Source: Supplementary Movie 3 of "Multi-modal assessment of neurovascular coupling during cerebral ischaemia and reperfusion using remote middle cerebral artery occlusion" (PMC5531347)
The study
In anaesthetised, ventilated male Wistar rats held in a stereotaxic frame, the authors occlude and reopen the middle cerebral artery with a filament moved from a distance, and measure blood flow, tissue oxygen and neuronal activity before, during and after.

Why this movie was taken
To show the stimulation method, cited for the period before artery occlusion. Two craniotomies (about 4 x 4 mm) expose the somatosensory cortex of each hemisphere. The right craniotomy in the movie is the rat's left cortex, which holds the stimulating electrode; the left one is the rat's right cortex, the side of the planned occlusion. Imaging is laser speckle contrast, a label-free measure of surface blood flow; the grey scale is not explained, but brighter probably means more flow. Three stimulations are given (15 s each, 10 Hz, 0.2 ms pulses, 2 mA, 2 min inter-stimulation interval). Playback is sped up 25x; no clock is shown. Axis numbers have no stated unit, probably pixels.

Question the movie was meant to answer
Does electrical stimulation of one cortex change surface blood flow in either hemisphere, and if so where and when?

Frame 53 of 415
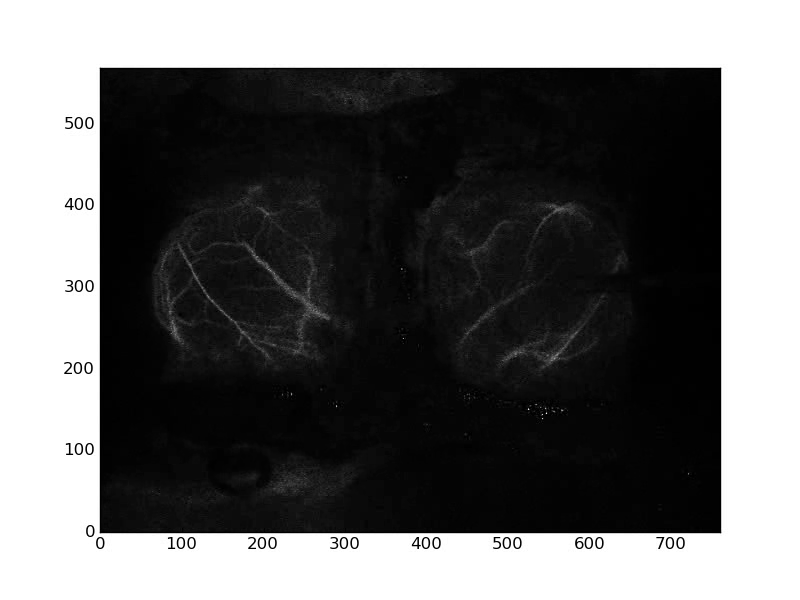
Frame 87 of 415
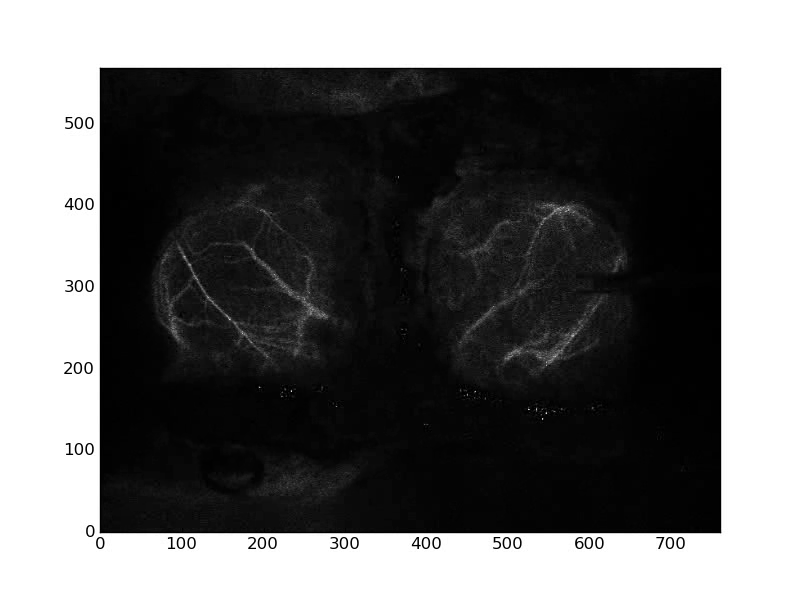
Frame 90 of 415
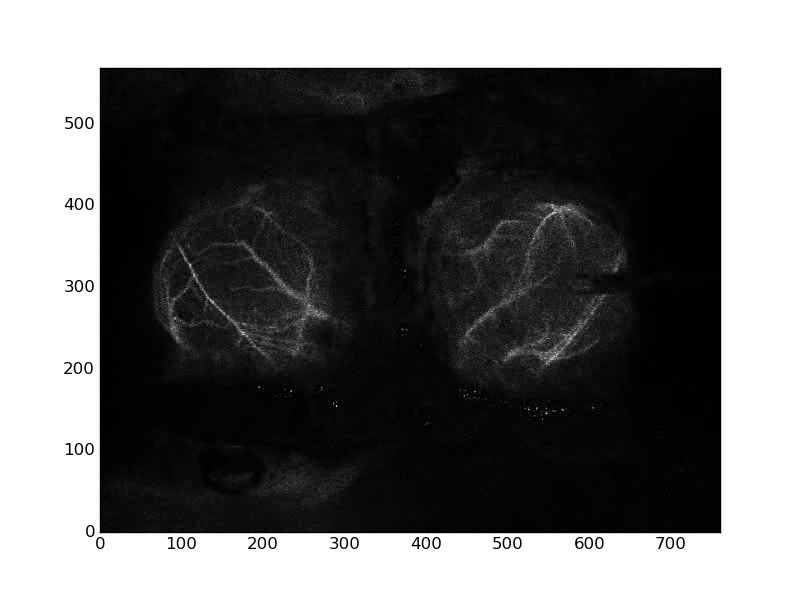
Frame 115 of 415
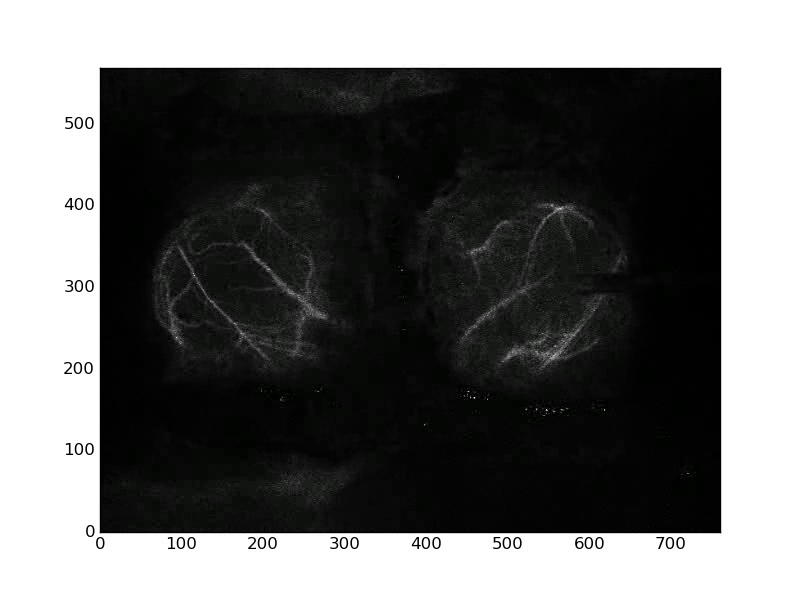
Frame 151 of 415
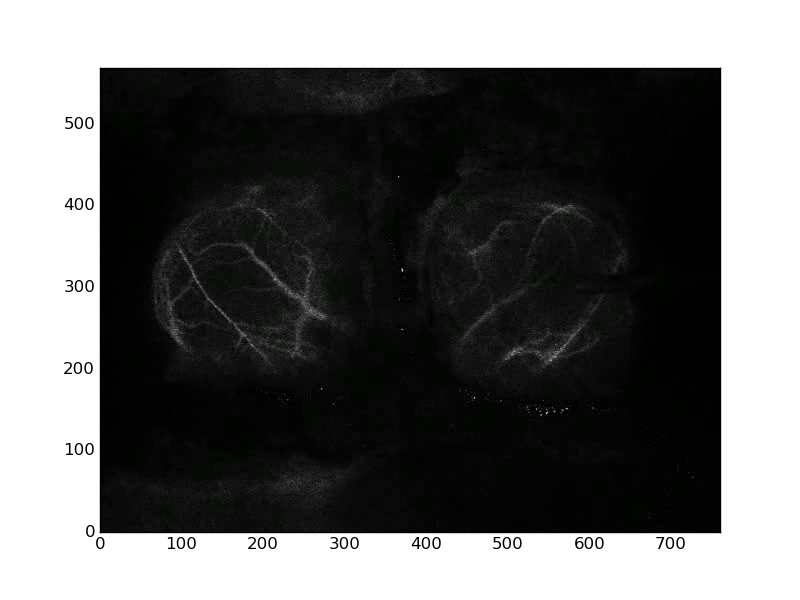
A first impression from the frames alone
The two hemispheres switch off with different kinetics: quickly in the opposite patch, over tens of seconds near the electrode. Seen: both responses turn down about 15 frames after onset. The opposite patch loses a large part of its gain within two or three frames, while tissue near the electrode takes about 12 frames to lose half and tens more to settle. The same asymmetry follows the second train (219-255) and the third (337-370). Established: flow after activation normally falls over seconds as dilators clear and arteriolar smooth muscle regains tone. Inference: the slow component near the electrode is something synaptically driven cortex mostly lacks, such as firing that outlasts the train, potassium or dilator load, or a direct effect of current on vessel walls. If it is direct, the electrode side is a poor model of physiological coupling and the opposite side a better one. Response size alone could also explain part of it.

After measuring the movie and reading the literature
Stimulated cortex keeps flowing; opposite cortex switches off
In one rat, after each of three electrical stimulations of one cortex, the extra blood flow on the opposite side lost half its gain in about 2 seconds, while the stimulated side took about 11 to 15 seconds, even where both sides had risen by the same proportion.

When neurons work harder, nearby arterioles open, and flow normally falls within seconds once the work stops. Here one cortex was driven by an electrode and the other through callosal fibres. Do the two switch off alike?

What would settle the cause is missing: graded current, recordings from the stimulated cortex, receptor block, and more animals. Only the kinetics can be tested here.

They differ in 3 of 3 trains in one rat. At about one second per frame (inferred from onset spacing), the opposite patch loses half its gain in 1.9-2.3 frames and then carries a tail of about a third. Tissue near the electrode keeps about 90% at 3-5 frames and halves at about 11. The early drop opposite is 0.52-0.53 of baseline against at most 0.06 in quiet periods.

The first reader suggested that response size might explain it. The movie allows a test, since parts of the stimulated window rose no more than the opposite patch. At gain 0.3-1.3, 51 of 55 opposite blocks halve within 5 frames and 84 of 87 stimulated blocks do not. The exceptions are real: four slow opposite blocks sit together at the lower edge, and three fast stimulated blocks lie at the window's margin. Blocks are not independent animals. Dividing by bone or midline signal keeps the contrast; saturation and motion do not explain it.

The cause remains untested. Current acting on vessel walls might be expected to act most at the electrode, yet halving takes 11 frames there, 16 at 100-130 px and 12 again at the far rim; a wide field would blur this test. The opposite side also has a slow tail without current, so slowness is not unique to the electrode side. Strong continuing callosal output is unlikely because the opposite patch falls at once, but local firing is possible. I favour a dilator or ionic load, at 0.35. MK-801 was applied to the stimulated cortex only and the right carotid was tied, so mode of drive is confounded with drug and perfusion.

The paper states that flow rises last "the duration of the stimulation in both" cortices but plots the right only. Fig 2a and Supplementary Fig 3 already show a fast fall with a slow tail. Other figures give no stimulated-side decay. The nearest result opened, prolonged oxyhaemoglobin at a microstimulation site, was also seen with visual stimulation. What remains is a gain-matched comparison of two hemispheres in one animal: a caution about treating the electrode side as a normal coupling control.

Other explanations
1. Response size or display scaling alone: 0.03. Against: matched-gain counts, similar baselines, no saturation. Matched flow gain is not proof of matched neuronal drive.
2. Direct action of current on vessel walls: 0.15. For: current on this side only. Against: t50 is not longest at the electrode; slow tail opposite. A field from 2 mA may cover the whole window, so the distance test is weak.
3. Firing that outlasts the train: 0.2. For: the authors applied MK-801 against seizures and spreading depression; opposite tail could be weak callosal drive. Against: the opposite patch falls at once. Local firing without callosal output is untested; the supplement's field potential is a single averaged response and recordings are described for the other cortex.
4. Unequal preparation: 0.2. MK-801 on the stimulated cortex only; right carotid tied, so the opposite cortex is hypoperfused. Whisker-evoked flow with the carotid reopened also falls fast (Fig 6b, sham n=3, isoflurane), which speaks against the carotid causing the fast fall but is another anaesthetic and stimulus. Drug effect and electrode injury are untested.
5. Systemic pressure or motion: 0.03. Bone changes 1-3% and other edge strips up to 5%, but the midline strip rises 7-12%; dividing by bone or midline keeps the result. Blood pressure for this movie was not seen. The upper opposite window dips 2-5% below baseline after trains.
6. Venous drainage or arterial spread: 0.04. Vessel-poor pixels agree, but the 4 slow opposite blocks lie together at one edge and may reflect local drainage.

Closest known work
Nearest opened: PMC11002944 (passages). Intracortical microstimulation in mouse visual cortex; oxyhaemoglobin at the site outlasts neuronal activation by many seconds. Same: long hyperaemia at an electrode. Differs: no opposite-hemisphere comparison in the passages read; prolongation also with visual stimulation, which speaks against it being special to direct drive.
PMC5531347 (source): same movie, plots the opposite decay only.
PMC6094971 (passages): speckle imaging after 10 s direct current in rat, flow +10% at 30 s and near baseline by 90-120 s. No opposite-side comparison in the passages read.
PMC4336552 (passages): bilateral 4-AP seizures; blood volume rises at the focus and falls opposite. Not switch-off kinetics.
PMC9422127 (passages): direct cortical stimulation, optical signal by current and frequency; no bilateral decay in the passages read.
PMC9780254 (search opening only, not opened): early and late hyperaemia components during sustained sensory stimulation.
Left as new: the switch-off of the two hemispheres compared in the same field and at matched gain, in one animal.

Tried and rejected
Response size alone: rejected for this animal. Saturation, repeated frames, motion, global change: do not explain it. Steady gradient with distance from the electrode: not seen; weak positive correlation (rho 0.20) with a fall again at the far rim. Gain against t50 within the stimulated side: rho -0.09, not monotonic.
Went against my reading: 4 of 55 slow opposite blocks and 3 of 87 fast stimulated blocks; t50 overlap at the extremes even at gain 0.8-1.3; slow tail on the supposedly fast side; slightly better fit with an added fast term on the stimulated side. Similarity of the two tails after +5 (r 0.98-0.99) is weak, since any two smooth decays correlate. A first delay fit failed on its bounds and was redone; its single-exponential rmse used trial averages and is not directly comparable.
Ten searches of openly licensed titles and abstracts; absence there is weak evidence.

